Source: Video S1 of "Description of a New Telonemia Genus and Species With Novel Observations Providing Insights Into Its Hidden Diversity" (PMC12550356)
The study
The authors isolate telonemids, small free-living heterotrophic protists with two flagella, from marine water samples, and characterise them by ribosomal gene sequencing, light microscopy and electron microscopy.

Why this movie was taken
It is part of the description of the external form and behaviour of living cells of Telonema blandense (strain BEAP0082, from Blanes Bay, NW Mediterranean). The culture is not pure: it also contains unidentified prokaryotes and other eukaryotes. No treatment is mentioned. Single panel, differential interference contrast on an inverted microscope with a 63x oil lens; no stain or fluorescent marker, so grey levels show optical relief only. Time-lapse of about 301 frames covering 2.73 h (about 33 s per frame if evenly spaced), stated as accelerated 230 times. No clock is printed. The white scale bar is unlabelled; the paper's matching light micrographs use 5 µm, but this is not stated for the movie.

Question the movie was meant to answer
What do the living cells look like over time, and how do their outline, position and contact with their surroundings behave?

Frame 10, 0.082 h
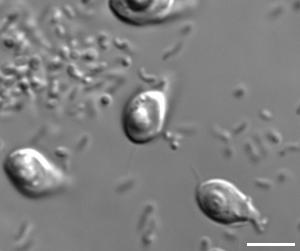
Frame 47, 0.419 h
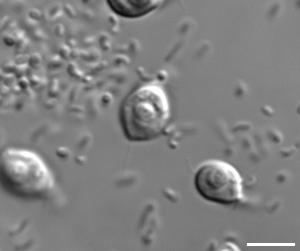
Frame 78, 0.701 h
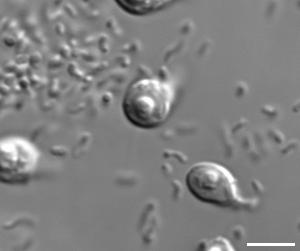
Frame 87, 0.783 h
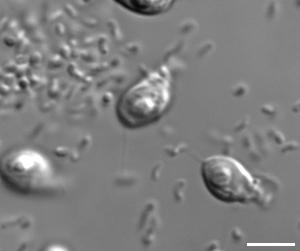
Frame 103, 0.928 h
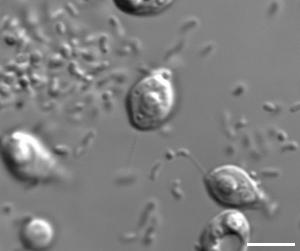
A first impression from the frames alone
The lower cell returns to nearly the same anchor spot for about two hours, through repeated excursions. Across the sampled frames the visible far end of the thread stays in a small area well under one cell length wide (0.08-0.46, 0.77-1.12, 1.32-1.80 h). This holds although the cell lunged away at 0.52 h and sat over the spot at 1.17 h. After the longest trip (1.82-1.92 h) a thread again points to roughly the same area, apparently shifted by a fraction of a cell length (2.02-2.18 h). A cell that let go and re-stuck at random should not keep finding the same place. Inference: either the attachment is never lost and only becomes slack or hidden, or the cell leaves a sticky footprint it can reattach to. The background mentions neither attachment nor site fidelity. Positions were judged by eye from reduced frames.

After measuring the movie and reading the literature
Threaded flagellates return to one anchor area
In one movie, two cells of a tiny marine flagellate each held a thin rear thread whose far end stayed within about half a cell length for over two hours, and after five of six lunges the cell came back and the thread ended in the same area again.

Telonemids are small swimming predators that can also sit on a surface. In this movie two Telonema blandense cells each trail a fine thread from the rounded rear. The first reader saw the lower cell's thread end at nearly the same place despite several lunges, and asked whether it never lets go or finds a sticky footprint.

What cannot be tested should come first. No thread is visible during the lunges and frames are about 33 s apart, so unbroken attachment is an inference. No other movie can repeat the test. After the lower cell's fourth lunge, at frame 247, no rear thread is seen again.

Within those limits the observation holds. In registered frames the lower thread's far end scatters by 6.4 px rms, against 9.2 for its root and 14.3 for the rostrum; an end simply carried by the cell would scatter by 10.6-13 px. Thread lines converge on overlapping areas in three bouts. After the first three lunges the end is displaced by 3, 7-8 and 11 px.

The neighbour agrees. Automated detection puts the upper thread's end at x 124-132 in 90% of detections. That cell moves right over the thread's end at frames 111-115 and 193-198, and both times the thread reappears at about the same x. In all, five of six lunges in two of two threaded cells ended with the thread in the same area.

The end is not a fixed dot. It wanders by up to 15 px without any lunge and partly follows the cell in both cells (slopes 0.35-0.5 below, 0.55-0.61 above). Part of what looks like the end is probably where the thread is lost to view.

Because displacement after lunges is no larger than ordinary wander, nothing calls for re-sticking, and the lower cell's measured lunges stay within the reach of the longest pseudopodium the authors report. A slack but unbroken tether is the simplest account, about 70% likely. Re-sticking nearby remains possible, most of all at the third lower lunge. What pulls the cell back is untested, and a footprint has no evidence.

The paper already names the thread as a posterior pseudopodium that appears to provide attachment, labels it on both cells in Fig 4e and cites this movie. T. papanine has the same structure, and T. cruzi returns near its original position on extensible tethers. What is left as new is modest: in these two cells one anchor area is kept for over two hours through self-driven lunges.

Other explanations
1. Detachment and re-sticking close by: about 18%. For: thread unseen in lunges; 11 px shift after the third lower lunge; no return after the fourth shows the thread may be given up. Against: not needed by the shifts; both upper-cell lunges end with the thread at the same x. A secreted footprint, the reader's second idea, has no direct evidence.
2. The visible end is only where the thread is lost to view: partly true, about 7% as the whole story. For: tip follows root (0.35-0.5) and far follows mid in the upper cell (0.55-0.61); in two bouts the end stops 7 and 2 px short of the convergence point. Against: lines converge on similar areas; end nearly still while the root moves 18 px.
3. Rostrum or flagella hold the cell and the tip is carried: about 5%. Against: rostrum ranges more than the tip; carried-tip null rejected (0 of 5,000).
4. Drift or registration: rejected, about 4 px and corrected.
5. Cells swapped between frames about 33 s apart: unlikely but not excluded at frames 200-203, when an intruder touched the cell.

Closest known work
Nearest for the structure: PMC8924772 (opened, passages): Telonema papanine motionless cells have a thin 2.2-10.7 um posterior pseudopodium used for substrate attachment, with no time course of the anchor there.
Nearest for the behaviour: PMC10032539 (opened, passages): Trypanosoma cruzi epimastigotes held by extensible membrane nanotubules with anchoring pads return near their original position when flow stops. Differs: parasite, tether from the flagellum, driven by flow.
PMC12550356 (source, opened): same cells, thread and proposed attachment role.
Left as new: the anchor area is kept for over two hours through self-driven lunges, in two telonemid cells.
PMC12676123 and PMC2891722: telonemid phylogeny, search results only, not opened.

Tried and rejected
Tests the claim needs: anchor moves less than the cell (run, passed); return after lunges (run, 5 of 6); second cell (run, passed); independent movie (not available); thread seen intact during lunges (cannot be run here: hidden or too faint, 33 s frames).
Two automated tip finders for the lower cell failed: the first ended without output, the second locked on to the bright cell edge. Unblinded by-eye readings were used instead. The first upper-cell detector was contaminated by cells entering its window and replaced by one that rejects such frames. Only x is automated for the upper cell; its y (about 160-168) is by eye. Thread-free control strength 0.53 against 3.09 on the thread. Registration on the right-hand rods was unstable and dropped. An automatic list of upper-cell lunges missed frames 111-115, so lunges were counted by eye and smaller ones may be missed. Searches for same-site re-attachment in free-living flagellates found nothing closer than T. cruzi.

